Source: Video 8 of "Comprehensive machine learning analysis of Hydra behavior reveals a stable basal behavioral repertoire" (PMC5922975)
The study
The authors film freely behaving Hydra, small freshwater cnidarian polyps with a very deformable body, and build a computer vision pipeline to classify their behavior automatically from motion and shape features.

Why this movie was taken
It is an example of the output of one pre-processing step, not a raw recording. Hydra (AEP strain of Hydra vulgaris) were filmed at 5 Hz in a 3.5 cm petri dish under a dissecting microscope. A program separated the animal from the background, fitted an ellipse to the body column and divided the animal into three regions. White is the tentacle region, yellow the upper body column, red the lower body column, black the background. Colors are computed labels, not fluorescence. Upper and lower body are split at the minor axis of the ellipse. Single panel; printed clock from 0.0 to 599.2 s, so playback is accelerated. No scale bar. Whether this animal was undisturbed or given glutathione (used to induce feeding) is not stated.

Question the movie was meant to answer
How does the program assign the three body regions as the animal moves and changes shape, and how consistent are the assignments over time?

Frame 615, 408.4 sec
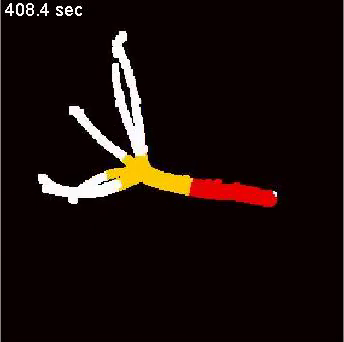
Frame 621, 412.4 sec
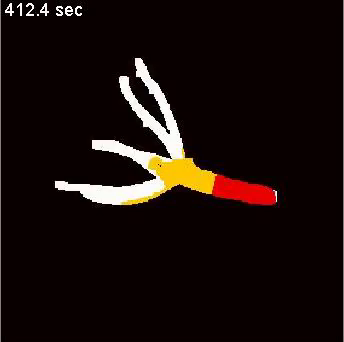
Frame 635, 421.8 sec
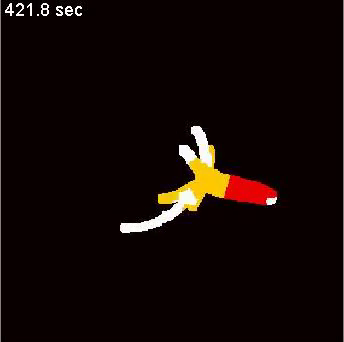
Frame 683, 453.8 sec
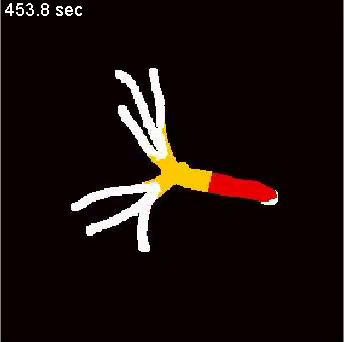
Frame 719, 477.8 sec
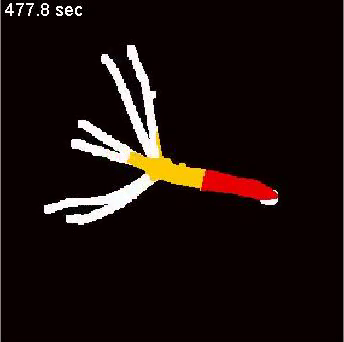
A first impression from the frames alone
A roughly 16 s footward-swing rhythm may keep its phase through a near whole-animal contraction. Notes place a tentacle footward on the same flank near 372, 387, 405, 451, 467, 485 and 499 s. Spacing is about 14-18 s before and after the contraction that starts near 411 s. The 46 s gap spanning the contraction is close to three such intervals, so the later swings fall near where the earlier series would have put them. If real, the tentacle's oscillator kept running, or was not reset, while column and tentacle muscle were strongly recruited. From other work, Hydra has several separate nerve-net rhythms; a tentacle rhythm independent of contraction bursts is inference. Cautions: two cycles are hidden during the contraction, the events are few, with a 16 s period a chance match is quite possible, and tentacle identity is not certain. After about 500 s footward swings occur on both flanks, so the simple rhythm may change.

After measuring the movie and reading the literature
Tentacle swings pause after one of two contractions
In this film of one Hydra a tentacle swings loosely about every 15 seconds; no swing is visible for about 20 seconds after one of its two contractions, and the later swings are too few and variable to show whether a hidden clock kept time.

The test that would settle this, phase over many contractions, cannot be run: the movie has one animal and two contractions, and 0 of 4 other movies opened is suitable. The test that could be run does not support the claim.

A Hydra polyp lies with its foot fixed and about six tentacles spread. The first reader proposed that one tentacle's footward swing keeps its phase through a contraction near 411 s.

The swings are real. I mapped the silhouette into angle around the crown against time and inspected nearly every kept frame around the events. All seven noted lower-flank poses are present, at 371.5, 388.7, about 406, 451.4, 467.4, 485.2 and 499.3 s. Swinging starts near 118 s and lasts to the end. Of 20 lower-flank gaps, 14 are short (mean 15.3, SD 1.8 s) and 6 are long. The blind measures are weaker: autocorrelation at 14.6 s is 0.20 in 118-290 s and zero in 300-410 s. The rhythm is loose.

Three poses precede the gap and four follow. With a pooled period the offset is -0.20 cycle, matched or beaten by chance 40% of the time; the earlier period alone gives -0.34 and the later alone -0.07. A simulated unreset oscillator with the observed jitter favours 'kept' over 'random' by only 1.2 to 1.

The gap is partly visible. A stub of unproven identity lies on the lower flank at about 418-426 s, when the first missing swing was due; this favours the first reader. The second, due near 438 s, is not seen, and the silhouette is quiet at 426-447 s (0.13-0.17 of its area changing per frame, against 0.30-0.32 afterwards). The tentacle is short and merged with the lower pair then, so a small movement could be missed.

After the contraction near 295 s there is no such pause: a footward pose at 304 s falls 0.95 cycle after the last on either flank, but 1.77 cycles counting the lower flank only. So the pause is 1 of 2.

Crown nodding seen in projection may contribute: the body axis shares the 16.3 s period at 446-510 s (r=-0.37), though correlation is weak earlier (-0.05, +0.24).

Seen: swings, a quiet interval, two contractions. Untested: clock, cause and mechanism. The source paper already calls individual tentacle movement oscillatory, and separate nerve-net rhythms with a tentacle-base pattern tied to nodding are known. A 1971 title on isolated-tentacle pacemakers was not read. I judge this ordinary swaying, with phase keeping unsupported.

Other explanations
1. Oscillator keeps phase through the 411 s contraction (first reader): about 12%. For: -0.20 cycle with pooled period, stub at the first predicted time. Against: chance 0.40, -0.34 cycle from the earlier period alone, 1 of 2 gap cycles without a visible swing.
2. Crown nodding or roll seen in projection as one tentacle swinging: about 15% as the main cause, possibly a contributor. For: body-axis angle has a 16.3 s component at 446-510 s (SD 1.35 deg, r=-0.37 with lower-flank occupancy), and a neighbour shifts in antiphase (r=0.64). Against: body-axis correlation is -0.05 in 118-290 s and +0.24 in 300-410 s; the other tentacles appear to move far less (by eye).
3. Segmentation artefact or mixed tentacles: about 3% for the swings, which are smooth over several frames; a serious limit for identity during the gap.
4. Contraction resets the rhythm with a fixed delay: not testable with 2 contractions; the first footward swing comes about 9 s and 40 s after onset, against one fixed delay.

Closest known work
Nearest, opened: PMC5922975 (source). Same: names oscillatory individual tentacle movement overlapping with other behaviors. Differs: no period or phase in the passages and figures seen.
PMC10942621 (opened by keyword): summarises Dupre and Yuste 2017: CB, RP1 and RP2 circuits with separate firing, and a fourth pattern at the tentacle bases tied to head nodding. Differs: no tentacle phase across contractions in the passages read.
PMC7452734 (opened by keyword): independent oscillating CB and RP circuits. Its references list Rushforth and Burke 1971, 'Pacemaker activity of isolated tentacles' (title only, not read; a lead).
PMC8324302, PMC3882753, PMC8144215: search hits, not opened.
Left as new: only a rough period (about 15 s) in one animal and a pause after 1 of 2 contractions; phase keeping is not shown. The search covered only open papers' titles and abstracts.

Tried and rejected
The first crown estimate jumped into merged tentacles and was replaced by extrapolation from the yellow/red boundary. An autocorrelation surrogate begun in a check gave no usable number. Three extrapolation periods gave -0.07, -0.18 and -0.34 cycle. Repeats were sought in four other movies; none is suitable.

